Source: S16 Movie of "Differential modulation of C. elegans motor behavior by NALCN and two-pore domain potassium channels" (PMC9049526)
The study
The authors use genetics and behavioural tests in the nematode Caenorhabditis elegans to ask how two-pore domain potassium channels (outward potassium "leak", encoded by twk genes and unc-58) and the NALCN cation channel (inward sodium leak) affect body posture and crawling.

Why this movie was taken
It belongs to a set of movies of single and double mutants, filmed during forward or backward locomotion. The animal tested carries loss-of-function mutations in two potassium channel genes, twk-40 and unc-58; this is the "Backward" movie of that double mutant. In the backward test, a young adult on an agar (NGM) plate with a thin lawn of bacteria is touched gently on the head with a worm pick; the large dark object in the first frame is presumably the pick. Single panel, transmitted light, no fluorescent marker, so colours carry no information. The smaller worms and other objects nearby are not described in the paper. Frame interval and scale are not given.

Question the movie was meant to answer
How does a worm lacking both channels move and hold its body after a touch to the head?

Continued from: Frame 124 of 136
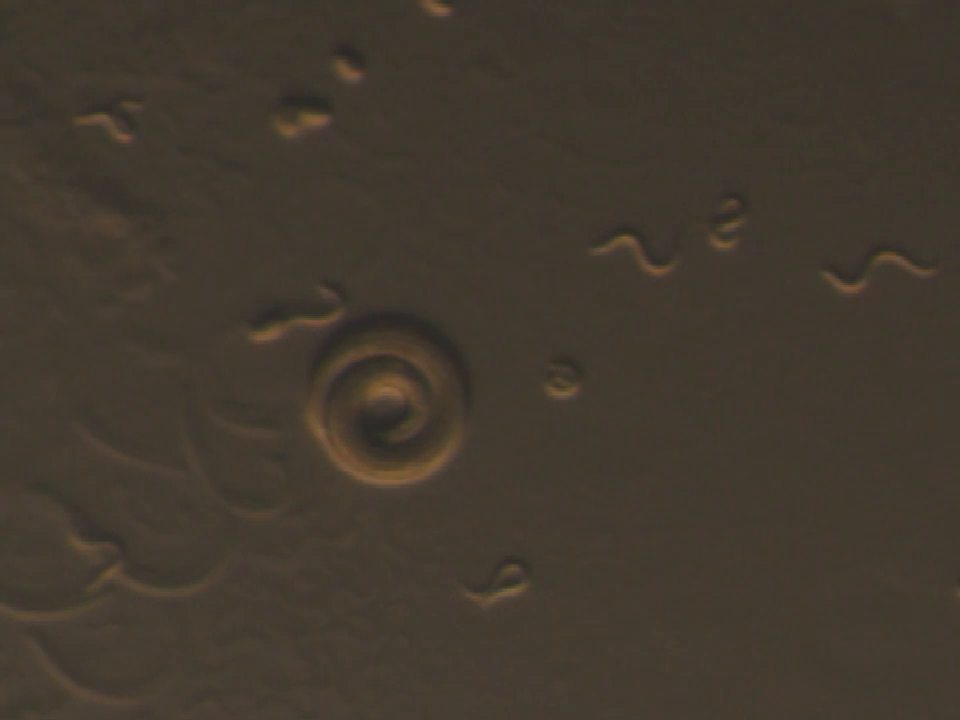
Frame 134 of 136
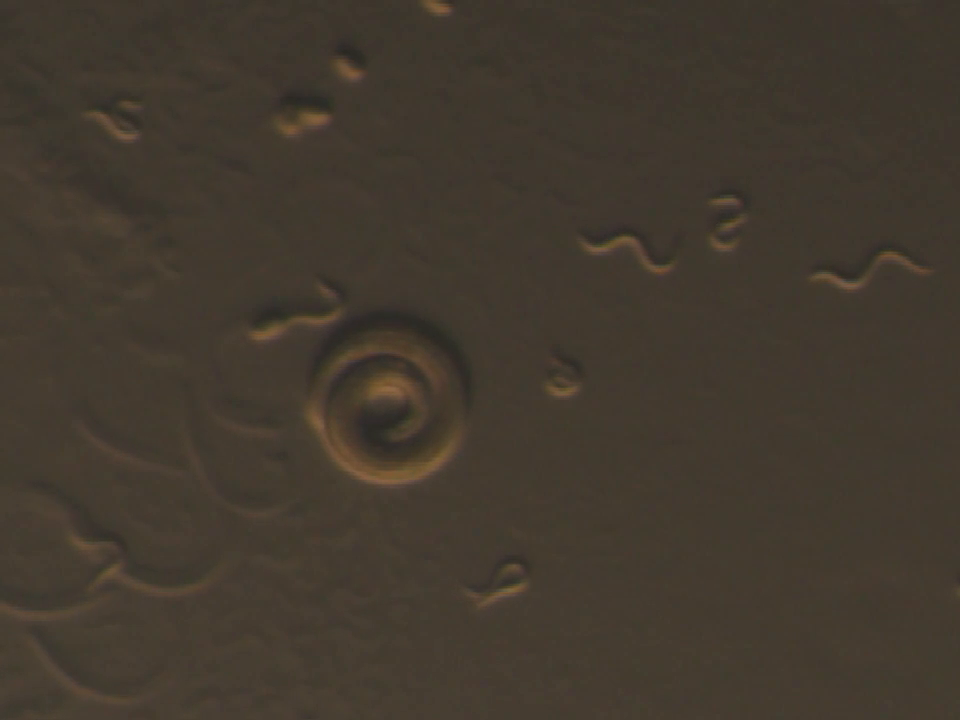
The worm stays in its finished coil and makes no visible attempt to leave it. The inner tip and the gap at the centre keep their places, and no opposite bend starts at either end; only the outer end creeps a fraction of a body width along the outer turn, as a last settling of the coil. Meanwhile two small worms nearby creep along their own waves and another partly uncurls, so the adult's stillness is its own and not a pause in the recording.

A whole body bent to one side has no opposing bends to push against the agar, so even strong muscle contraction would give little thrust. Inner-side muscle may remain contracted because weakened potassium leak prolongs motor excitation, or the muscle may have relaxed while the water film holds the turns together; a nearly still coil fits both.

Over this bout, bends still propagated without either channel but alternation was not sustained, and the probable reversal ended in a coil. That failure belongs to this bout: in the paper's forward movie of the same genotype, deep bends keep alternating throughout.

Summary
In wild-type worms, a gentle head touch recruits AVA/AVD interneurons and A-type motor neurons, which send alternating body-wall muscle bends from tail to head. TWK-40 is thought to restrain excitable cells by potassium leak; UNC-58's contribution is less predictable.

Times are frame numbers only. The double mutant begins deeply folded beside the pick and slides slowly forward through its own loop (from about 6, clear by 14). The slide continues while its presumed head is briefly clear of the pick (18–21), so it is not just being towed. The pick comes back over the head (22 and 27), the slide stops, and from 34 the head swings free as the tail pushes out: the probable start of reversal. The worm then travels tail-first (34–56), its deep bends fixed on the agar as tissue passes through them. From about 60 the leading end keeps bending one way, closes into a ring by 73 and spirals inward (73–107). Older opposite bends run off the trailing end without replacement. By 116 the whole body is coiled to one side, and it stays so, apart from slight settling, to the end.

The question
Partly answered. After contact with the pick, the double mutant makes a sustained slide with very deep bends that still alternate and propagate (34–56). Alternation then fails at the leading end, and the worm ends almost immobile in a flat spiral. Losing both channels therefore leaves propulsion possible, but posture is strongly exaggerated and this bout ends in coiling. Reversal is the favoured direction, because the touched end trails and drags no whip-like tail, whereas the same genotype's tail does when it crawls forward; the ends are not resolved well enough for proof. In the paper's companion movies, wild type reverses with shallower bends, and the twk-40 single mutant reverses with deep but alternating bends. The unc-58 single mutant crawls forward in ordinary alternating waves. There is no backward movie of it, and each genotype is one animal, so UNC-58's share cannot be assigned.

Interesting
1. The coil forms at the leading end, probably the tail. The wild-type and twk-40 backward movies also end in a ring, but there the formerly trailing end curls, as in an omega turn, in which the head bends steeply ventrally as forward movement restarts (PMC3614513). The double mutant's coil therefore probably reflects a different event, such as prolonged one-sided tail muscle activity, with proprioception or adhesion then locking it. The cause is a guess. Calcium imaging of AVA, A-type motor neurons and both muscle sides, plus repeats in a thin fluid layer, would separate drive from adhesion.

2. Bends propagate although alternation stops, suggesting that bend initiation and propagation are separable. Confidence is moderate, because body contact also guides the tip. The same genotype keeps alternating when crawling forward, so the failure may be specific to the backward circuit, whose A-type motor neurons generate their own rhythm (PMC5780044), or to this bout. Curvature tracking over many reversals would test this, as would restoring TWK-40 only in AVA or A-type neurons. Vulva position would show whether the coil is consistently dorsal or ventral.

3. Several small worms also curl, one staying in a tight ring for most of the movie, while others crawl in waves. If they are the mutant's progeny, the phenotype may begin in larvae and vary between individuals. Confidence is low, as genotype is unstated; filming staged, genotyped larvae would test it.

